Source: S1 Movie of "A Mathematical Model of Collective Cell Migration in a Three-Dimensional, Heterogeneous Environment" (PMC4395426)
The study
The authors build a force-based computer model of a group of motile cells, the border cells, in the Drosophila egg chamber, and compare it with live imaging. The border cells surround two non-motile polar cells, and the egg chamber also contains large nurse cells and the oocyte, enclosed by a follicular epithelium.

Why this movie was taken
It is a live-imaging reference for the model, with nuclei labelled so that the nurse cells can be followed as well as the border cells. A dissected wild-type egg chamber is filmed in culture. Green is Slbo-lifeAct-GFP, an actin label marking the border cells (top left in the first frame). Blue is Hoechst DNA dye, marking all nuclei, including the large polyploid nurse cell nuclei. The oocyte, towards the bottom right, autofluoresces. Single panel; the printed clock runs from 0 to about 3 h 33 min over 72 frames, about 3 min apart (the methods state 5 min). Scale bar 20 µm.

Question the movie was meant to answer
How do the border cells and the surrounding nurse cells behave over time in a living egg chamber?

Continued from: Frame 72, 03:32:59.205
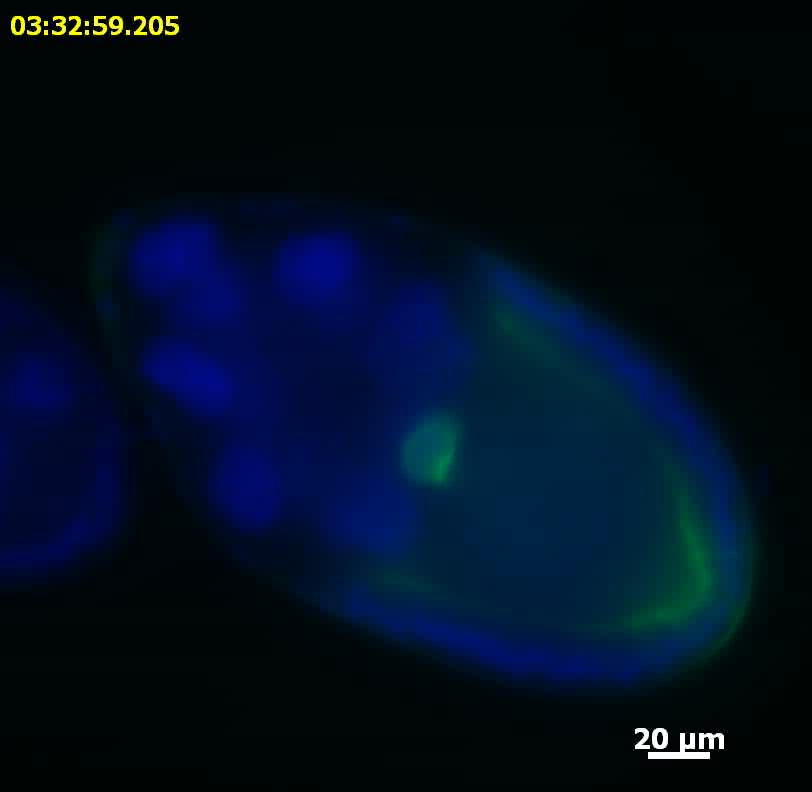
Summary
Border cells migrate by coupling actin-driven reaching to traction on nurse cells while carrying the polar cells, which probably lie in the cluster's darker interior. The cluster starts at the anterior tip with a lifeAct-rich protrusion toward the oocyte and advances at roughly 1 µm/min for much of the first 36 minutes. It then stalls, briefly points rearward (about 42 minutes), and rebuilds a front by 51 minutes. A slower advance to 78 minutes is followed by a rounded stall until about 96 minutes. From about 99 minutes a new protrusion leads, the group stretches from about 20 to 35 µm, and reach-and-pull cycles carry it onward. Its tip reaches the blurred oocyte edge near 160 minutes and gains little ground after 180; the group then compacts and flattens by 213 minutes, with lifeAct enriched at the oocyte face. In total it covers about 100 µm, averaging 0.5 µm/min. The target moves too: the oocyte's autofluorescent front shifts about 25-35 µm toward the border cells, mostly in the first two hours, through growth, focus or both. Nurse cell nuclei move mostly early and little later. The guiding ligands, adhesion and myosin known from other work are not visible here.

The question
The movie answers partly. Border cell behaviour is clear: the cluster leaves the anterior tip (0 minutes), travels between nurse cells (78 and 150 minutes), appears to meet the oocyte (about 160-180 minutes) and stays there, flattened (213 minutes). Its speed and shape vary, with stalls around 36-51 and 78-96 minutes. Nurse cells answer less clearly. One anterior nucleus shifts about 10 µm and reverses, including while the cluster stalls, whereas nuclei beside the later path move about 3 µm or less. Nuclear motion therefore does not consistently follow passage. Nurse cell membranes are unlabelled, so cells could deform around the cluster unseen. Changing focus and chamber deformation also limit the reading.

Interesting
First, stalls coincide with a lost or misdirected front, and new protrusions precede renewed advance. This could mean that leadership must be re-established before traction resumes. I am fairly confident of the sequence, not the cause, because depth is unseen. Three-dimensional imaging with single-cell labels and a Rac activity sensor, or photoactivated Rac during a stall, would test it.

Second, lifeAct persists along the flattened oocyte face. This may mark an adhesive docking interface. I am moderately sure of the enrichment; rotation or focus could contribute. E-cadherin and myosin imaging, with E-cadherin knockdown in the border cells or germline, would test it.

Third, the follicle cells over the oocyte have already largely formed their dense band when the cluster is leaving, and their anterior limit changes little after 78 minutes, while the cluster catches up with it. In other work on-time border cells stay level with that limit during stage 9 (PMC8547955), so this cluster starts late. The follicle cells at the limit meanwhile build an apical lifeAct spot from about 45 minutes, as expected if they are becoming centripetal cells, which also use slbo-driven expression (PMC7589894). Border cell progress may therefore not be tightly coupled to follicle cell maturation. Confidence is low to moderate, from one chamber with changing focus. Tracking both in many chambers, in culture and fixed controls, would show whether this lag is normal.

